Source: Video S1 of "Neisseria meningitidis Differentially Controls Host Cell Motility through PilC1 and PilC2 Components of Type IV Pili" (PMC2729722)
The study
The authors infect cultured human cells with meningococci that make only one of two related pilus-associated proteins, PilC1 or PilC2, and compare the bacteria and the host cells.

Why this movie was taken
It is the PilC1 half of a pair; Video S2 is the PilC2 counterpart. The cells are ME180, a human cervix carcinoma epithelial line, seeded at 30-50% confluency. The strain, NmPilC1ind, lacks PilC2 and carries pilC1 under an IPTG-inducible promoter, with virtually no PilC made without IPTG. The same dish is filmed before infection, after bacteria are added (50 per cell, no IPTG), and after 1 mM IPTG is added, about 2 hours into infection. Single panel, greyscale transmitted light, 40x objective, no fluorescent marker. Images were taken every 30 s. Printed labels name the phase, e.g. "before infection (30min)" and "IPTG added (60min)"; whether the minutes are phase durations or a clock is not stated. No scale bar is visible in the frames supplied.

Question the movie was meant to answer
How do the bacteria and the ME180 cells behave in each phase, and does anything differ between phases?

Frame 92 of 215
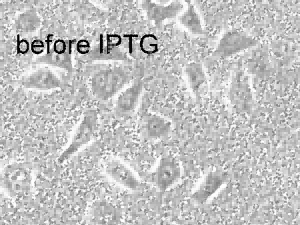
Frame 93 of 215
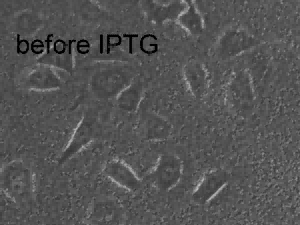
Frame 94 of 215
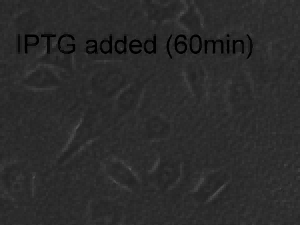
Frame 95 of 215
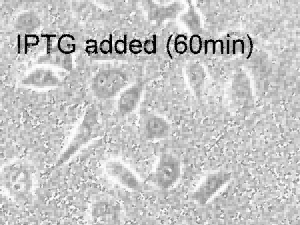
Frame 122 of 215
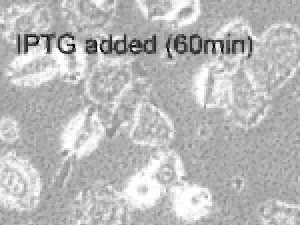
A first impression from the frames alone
Contracting bacterial bridges may pull on the host cells and trigger abrupt rounding. Frames show: at 8.5 min after IPTG granular material fills the space between the small central cell and the lower trio. This link shrinks and opens by about 14 min. In the same window two lower cells become bright spheres within about 30 s each (9.5-10 min), and the spindle shortens and thickens. Established: type IV pilus retraction generates force. Inference: a shrinking bacterial network anchored on several hosts could load their adhesions until they fail, so the rounding would be mechanical and need not come only from signalling. Host contraction, toxicity or coincidence remain possible, since rounding also occurred without bacteria.

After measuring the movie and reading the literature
Cells round suddenly; bacterial bridges not shown responsible
After meningococci switch on the PilC1 pilus protein, four human cells in one movie snap into balls, but neither of the two cells visibly joined by a bacterial bridge is among them and two of the four snap after that bridge has gone.

No tool here measures force, adhesion or pilus retraction, so the mechanical cause is untested; what can be tested is whether bridge and rounding belong to the same cells.

When PilC1 is switched on, an even haze of bacteria condenses onto host cells between about 6 and 9 minutes. One patch makes a granular neck between the small central cell and the cell below it. Two lower cells snap into bright spheres, each within one 30-second frame, at frames 113 and 114. Neck and rounding are real, not brightness or coding effects.

Some results favour the reader. The neck thins from 18 to 9 pixels over frames 110-113, during the roundings, and parts only at 121-123. An intact bridge is what pulling needs, so order does not refute the idea. The right cell's gap to the middle cell closes to zero by frame 112, so an indirect pull is possible. Both rounding cells shift partly toward the bridge, 58 and 44 degrees off it.

Other results count against it. I identified four abrupt roundings. Neither of the two cells the neck visibly joins was among them; the middle one brightened only gradually. The gap beside the right cell lacked granular material, 7.4 against 19.7 in the neck. Two of the four roundings came after the neck had gone: one at about 127-129 and the spindle at 151-152. The shifts point closer to the middle cell body, 28 and 16 degrees.

The spindle suggests a simpler account. It stays tethered by a tail until frame 150, loses it, becomes a sphere and glides toward the upper cluster. Losing hold and recoiling under the cell's own contractility is inference, but partial adhesion loss does make interphase cells round through actomyosin.

In the one PilC2 movie a granular clump touches neighbours and none snaps, although one cell there rounds gradually at frames 112-116 and PilC2 bacteria bind only some cells. Contact with a clump was not sufficient in that movie.

The source paper already reports PilC1-specific loosening from the substratum and infected-cell aggregates within the hour, citing these videos, with no apoptotic chromatin. Figure 3 prints this field without marking the round cells. Only the single-cell timing is additional.

I put adhesion loss with recoil at about 65%, tension from coating bacteria at 15% and the bridge at 10%, from four events in one movie.

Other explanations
1. Contracting bacterial bridge pulls cells off (first reader). FOR: condensation and neck thinning overlap the first two roundings; bridge intact at that time, as a pull requires; the right cell's gap to the middle cell closes at 112, allowing an indirect pull. AGAINST: 0 of 2 visibly joined cells snapped; no granular link to the right cell; 2 of 4 roundings after the neck had gone; no snap beside the S2 clump. About 10%.
2. Pilus tension from bacteria coating each cell, no bridge needed. FOR: rounding follows coating; pilus force of about 100 pN recruits actin within minutes. AGAINST: S2 bacteria also cluster and adhere without snapping, though only some cells are permissive; no retraction-deficient control. About 15%; it may act together with the favoured account.
3. Mitotic rounding. AGAINST: two neighbours snap 30 s apart and no division is seen. About 4%.
4. Death or toxicity. FOR: not tested in these cells. AGAINST: no significant chromatin condensation or nuclear fragmentation up to 6 h, data not shown. About 5%.
5. Contrast or codec artefact. AGAINST: shape, position and persistence change. About 1%.

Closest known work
Nearest: PMC2729722 (opened), the source. Same movie; it reports PilC1-specific loosening from the substratum. Left as new here: only the single-cell timing (one-frame snaps, tail release) and the bridge's position relative to them; no new mechanism.
PMC10165398 (opened, passages): partial adhesion loss makes interphase HeLa cells round through ROCK/actomyosin, leaving retraction fibres; enzyme or chelator, no bacteria.
PMC2861698 (opened, passages): N. meningitidis detaches brain endothelial cells partly through MMP-8; similar outcome, other cell type, after prolonged infection.
PMC3038865 (opened, passages): pilus-coated beads pulled at about 100 pN recruit actin and ezrin within minutes; no detachment by bridges.
PMC5142622 (opened, passages): gonococcal PilT and mechanosensitive EGFR activation; no rounding by pulling in the passages read.
PMC4565587 (opened, passages): gonococcal aggregates pull together and merge on plastic or glass; explains condensation, without host cells.
PMC6202395, PMC2642725 (abstracts in search only): meningococcal remodelling of host membrane and shear resistance.

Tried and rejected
Order argument dropped: the neck outlasts the roundings by about 4 min, but a pulling bridge should be intact then, and thinning overlaps the roundings. Connectivity of the right cell is weak: it read 'not connected' while the row gap reached 0 px at 112. Granularity over time falls with codec sharpness at 122, so it was not used for the break. The S1 sphere detector missed the left sphere at 113-114 and the third event (merged with neighbours); those rest on a lower-threshold blob list and images. S1 and S2 detector thresholds differ because of display contrast. Spindle principal-axis length failed. S2 neighbour contacts were judged by eye, not counted by segmentation.

